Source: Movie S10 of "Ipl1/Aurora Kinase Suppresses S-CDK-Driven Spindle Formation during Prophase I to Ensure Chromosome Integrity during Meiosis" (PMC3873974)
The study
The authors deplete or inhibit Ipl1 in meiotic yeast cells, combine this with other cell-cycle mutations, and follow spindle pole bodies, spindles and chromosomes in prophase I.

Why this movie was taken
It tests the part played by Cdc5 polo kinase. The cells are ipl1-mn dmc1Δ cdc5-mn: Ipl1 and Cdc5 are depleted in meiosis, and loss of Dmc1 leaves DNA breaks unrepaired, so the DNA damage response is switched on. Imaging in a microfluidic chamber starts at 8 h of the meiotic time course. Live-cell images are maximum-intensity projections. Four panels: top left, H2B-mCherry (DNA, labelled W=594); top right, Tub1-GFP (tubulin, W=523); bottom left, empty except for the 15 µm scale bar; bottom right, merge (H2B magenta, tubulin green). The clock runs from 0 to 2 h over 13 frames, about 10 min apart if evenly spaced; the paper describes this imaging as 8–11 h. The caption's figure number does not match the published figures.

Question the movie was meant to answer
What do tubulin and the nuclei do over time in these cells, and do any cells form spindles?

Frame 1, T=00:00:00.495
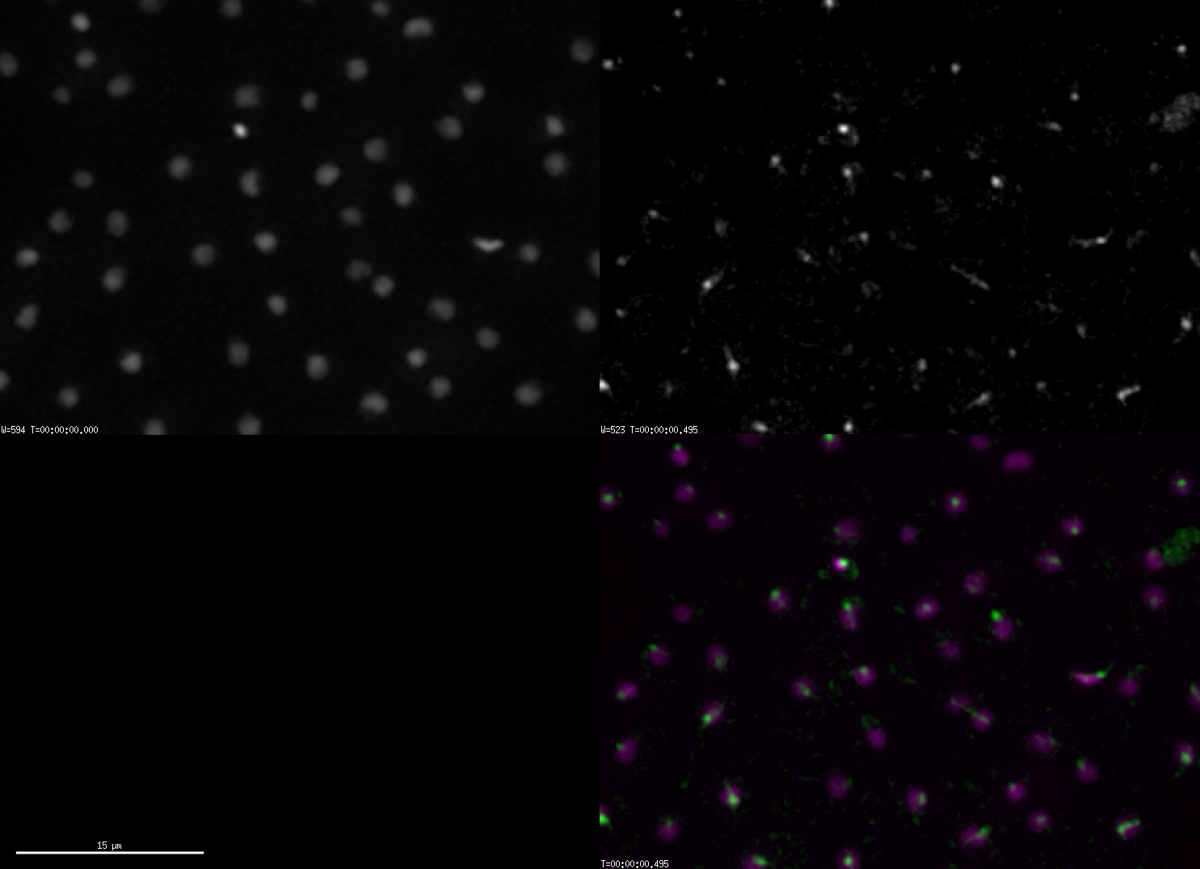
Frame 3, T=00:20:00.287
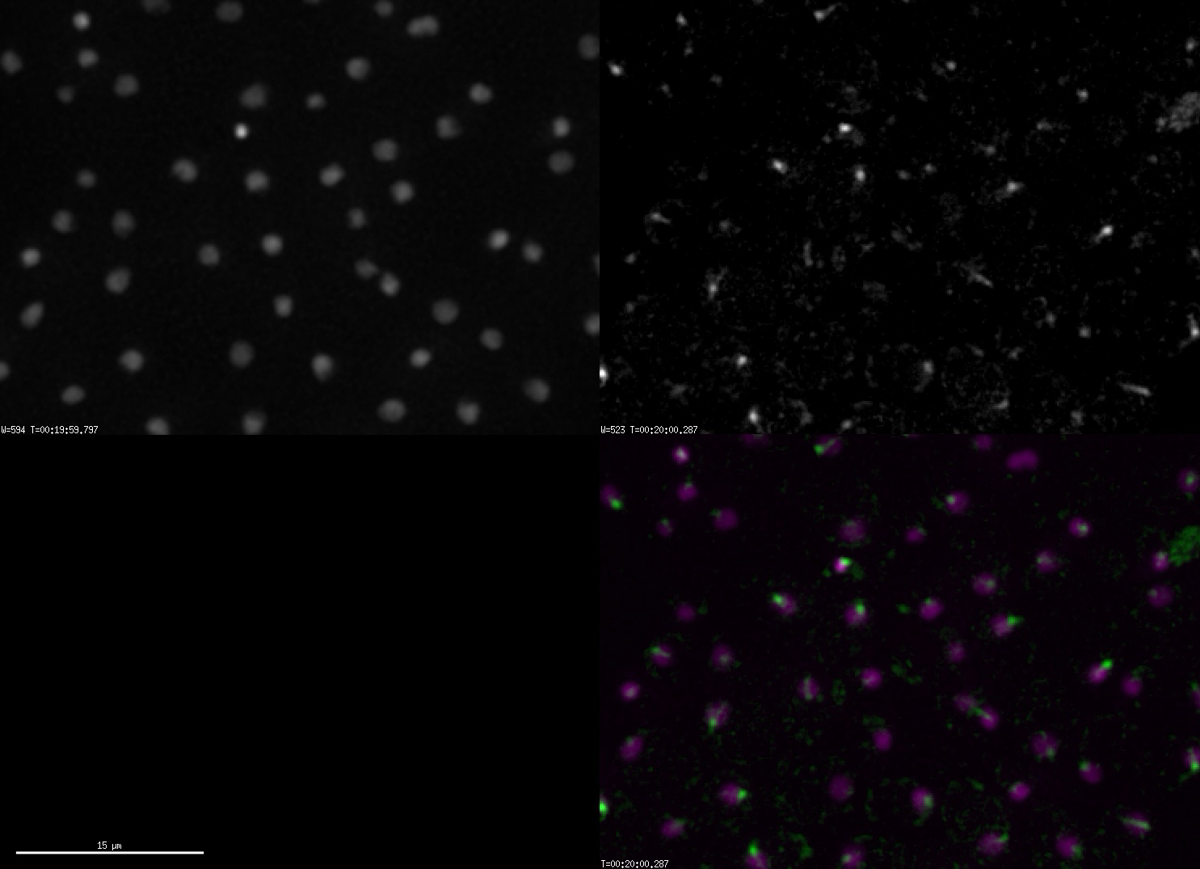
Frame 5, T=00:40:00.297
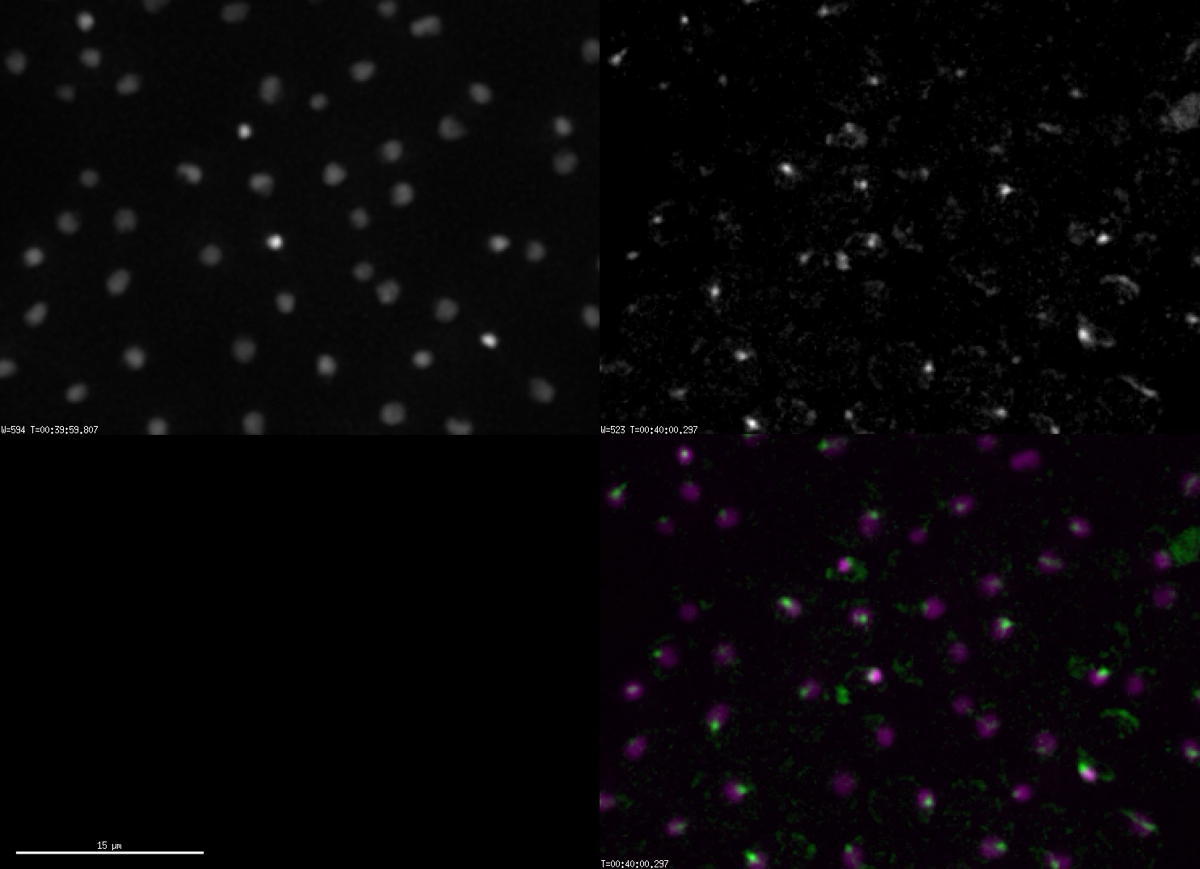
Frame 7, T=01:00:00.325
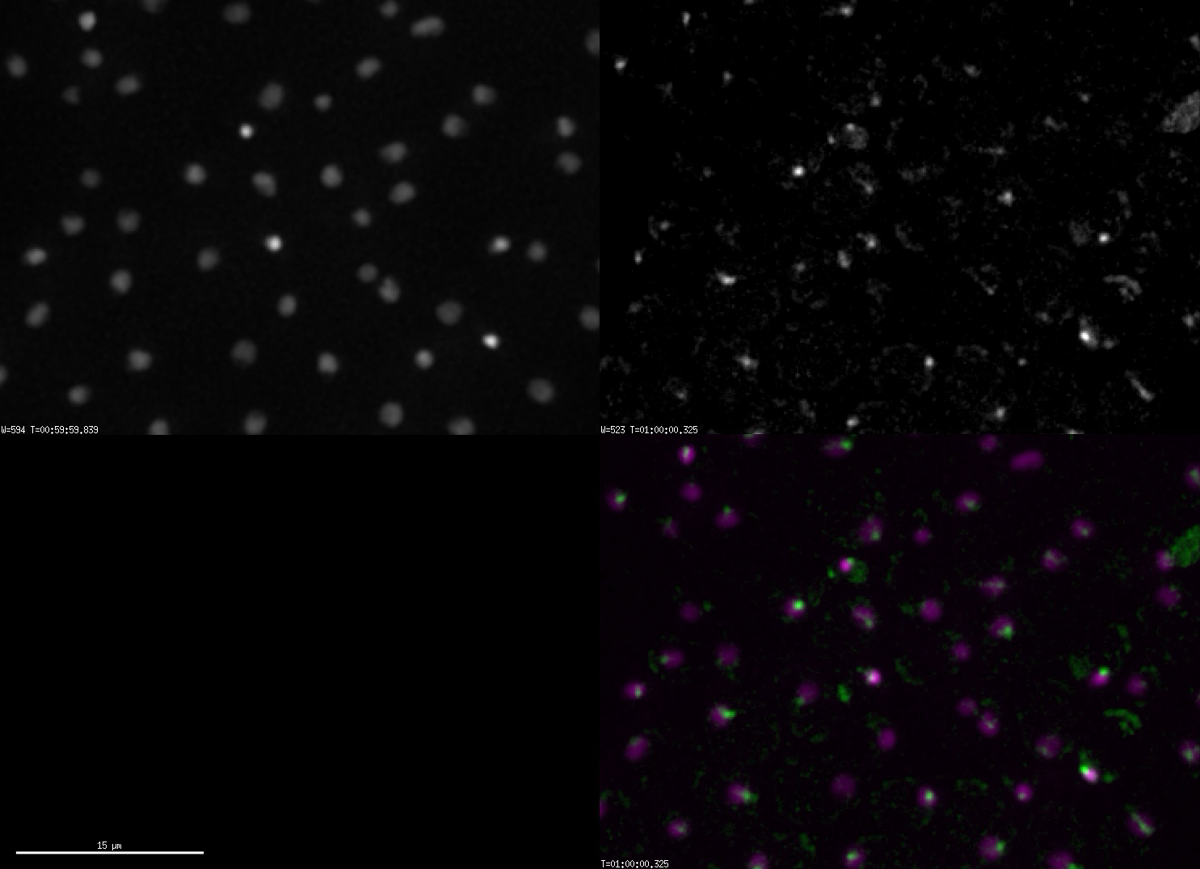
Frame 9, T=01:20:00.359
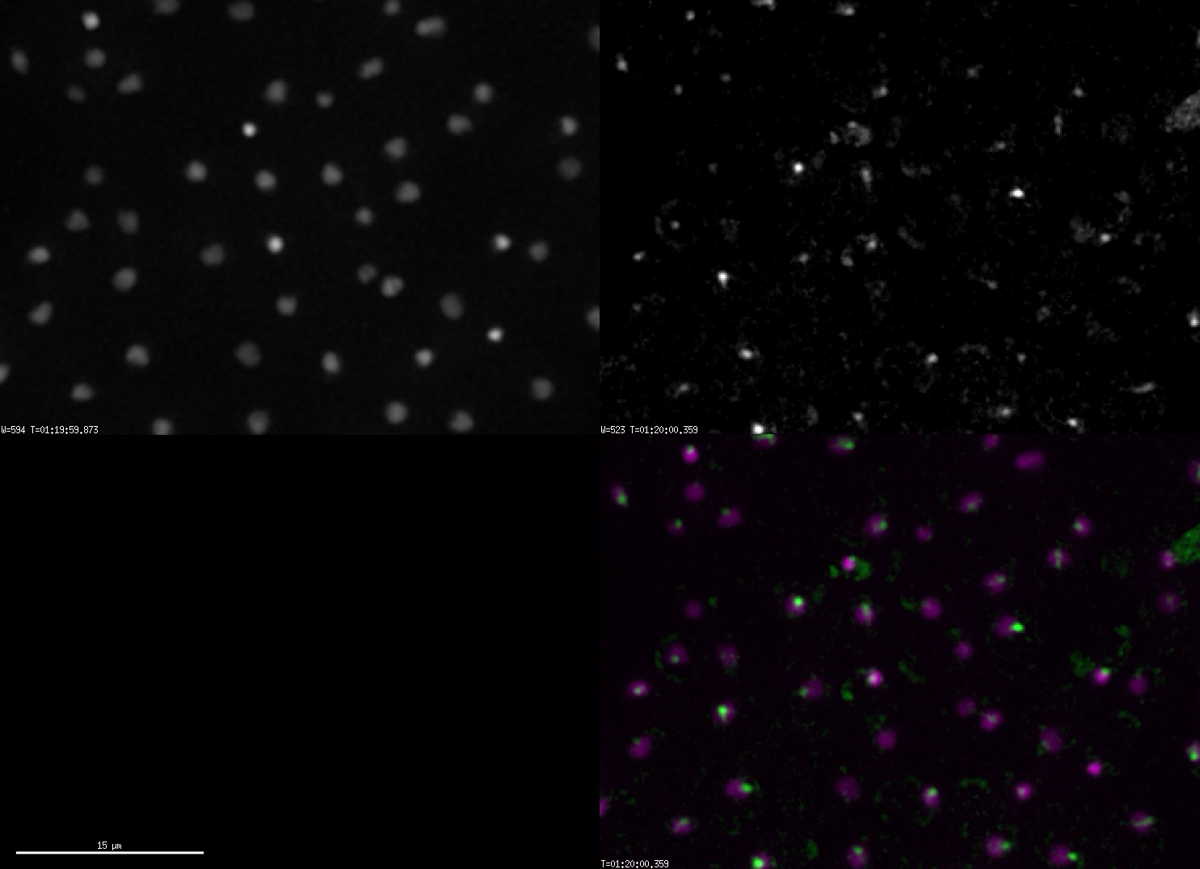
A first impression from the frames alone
Cdc5 depletion suppresses or delays Tub1 bars released by Ipl1 loss, although the checkpoint should already limit Cdc5. In the frames, most nuclei keep Tub1 foci and short-lived bars, and no H2B mass visibly splits. The earlier counts give bars of at least 1.5 µm in about 7% of Tub1-positive nuclear observations here (32 of 457), against 35% with Cdc5 present (144 of 407) and 2% with Ipl1 present and Cdc5 depleted (6 of 305). The later movie of this genotype reaches 20% (86 of 430). In other work, unrepaired breaks inhibit Ndt80 and so normal Cdc5 induction, so an extra effect of cdc5-mn is unexpected. My inference is that a small Ndt80-independent Cdc5 pool, or escape from the checkpoint, helps separate the poles when Ipl1 is missing, and that its loss delays spindles more than it blocks them. Repeated observations of one nucleus are not independent, and each genotype rests on one movie.

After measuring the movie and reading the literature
Losing Cdc5 delays early spindles, as already published
In yeast cells held before their first meiotic division and lacking the kinase Ipl1, 16 of 20 followed nuclei made a spindle-like bar at some point when Cdc5 was present but at most 8 of 41 did when Cdc5 was also depleted, which is the result the paper made this movie to show.

The decisive tests of cause, Cdc5 protein in the triple mutant and its timing without Ndt80, cannot be made from these movies, and each condition is a single movie.

Budding yeast that cannot repair meiotic breaks (dmc1Δ) stay in prophase I with unseparated spindle poles. Removing Ipl1 lets many build spindles anyway. The first reader noticed that removing Cdc5 too makes these spindles rare at 8 h and commoner later, and asked why Cdc5 matters when the checkpoint already limits it.

The observation holds. With one length scale and one rule, spindle-like bars appear in 27 of 497 Tub1-positive nuclear observations here, 120 of 480 with Cdc5 present, 6 of 551 with Ipl1 present and Cdc5 depleted, and 69 of 401 in the same triple mutant at 12 h. Counting followed nuclei, 8 of 41 ever show a bar here, about 5 after removing cytoplasmic haze, against 16 of 20 with Cdc5 and 9 of 18 at 12 h. Clipping or blurring the other movies shrinks the gap but does not close it, and DNA masses are also less stretched here.

Several measurements limit the claim. Per nucleus, the few bars here do not exceed the Ipl1-present control (8 of 41 against 3 of 32, p=0.33). Bars fall rather than rise during this movie, so delay rests on the separate 12 h movie, where they rise. The Cdc5-positive movie starts with bars in 17 of 34 nuclei, while fixed cells of that genotype at 8 h are about 90% prophase (Fig. 5C). Strains also differ in CDC5 allele and PDS1 tag.

The paper states the result in its abstract, plots about 80%, 5% and 24% in Fig. 8 and calls it a 4 h delay. It also addresses the puzzle: the authors report very low late Cdc5 in arrested cells, infer that low Cdc5 may suffice when Ipl1 is low, and show that inducing Cdc5 in ndt80 cells enhances spindles only when Ipl1 is depleted. Against wholesale checkpoint escape, 37% of 52 phospho-Hop1-positive nuclei have separated poles. A general delay remains a partial rival, because Cdc5 loss also impairs Ndt80 production.

An endogenous Ndt80-independent Cdc5 pool is therefore inference; the western shows no clear Cdc5 at 8 h. The finding is sound in direction but is the published conclusion of this experiment.

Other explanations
1. General meiotic delay from Cdc5 loss. For: the paper cites impaired Ndt80 production and a delay similar to cdc5 alone; S12 bars rise late. Against as sole cause: CDC5 induction in ndt80 cells (Fig. 8J). About 25% as a contributor, 10% as the whole.
2. Staging or day-to-day variation. For: S7 starts at 17/34 bars at nominal 8 h but fixed cells of that genotype are about 90% prophase at 8 h in Fig. 5C, although Fig. 5A shows most with separated SPBs by then; day-to-day variation is admitted. Against: published n=1175 and 1239. About 25% as a contributor, 10% as the whole.
3. Display and focus: reduces but does not remove the gap. 5% as the whole.
4. Strain differences: the triple parents list pCLB2-3HA-CDC5 and no PDS1-tdTomato, dmc1Δ cdc5-mn lists pCLB2-CDC5 with it. Untested, 5%.
5. Checkpoint escape. For: phospho-Hop1-positive cells fall from 78% to 54% in ipl1-md dmc1Δ; ectopic CDC5 can silence the zip1Δ checkpoint without Ndt80. Against: no clear Cdc5 or Clb1 induction, and 37% (n=52) of phospho-Hop1-positive nuclei have separated poles. 15% as a contributor.

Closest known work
PMC3873974 (source, opened): same strains, movies and conclusion; it scores cumulative proportions, I score observations and followed nuclei. Nothing of the main claim is left as new. PMC8533733 (opened in passages): checkpoint inhibits Ndt80, which is needed for CDC5 expression, and ectopic Cdc5 silences the checkpoint; differs in zip1Δ and in not testing Ipl1-released spindles in the passages read. PMC2797610 (search listing only): high Cdc5 overrides the Mec1 checkpoint in budding yeast. Shirk et al. 2011 (Ipl1 and SPB cohesion) and Kim et al. (cited by the source) were not opened.

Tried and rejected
Display clipping, blur and gamma as the whole cause: gap reduced, not removed. Unequal movie length: restricting S7 to 13 frames widens the gap. Pseudoreplication: per-nucleus Fisher still separates main from S7 and S12. Residual 8 h bars as a clear excess over the Ipl1-present control: not supported per nucleus. A rise within the main movie: not found. The joined pair of H2B masses as a division: undecided, could be neighbouring cells. Searches returned only the source paper for the combined Ipl1 and Cdc5 effect.

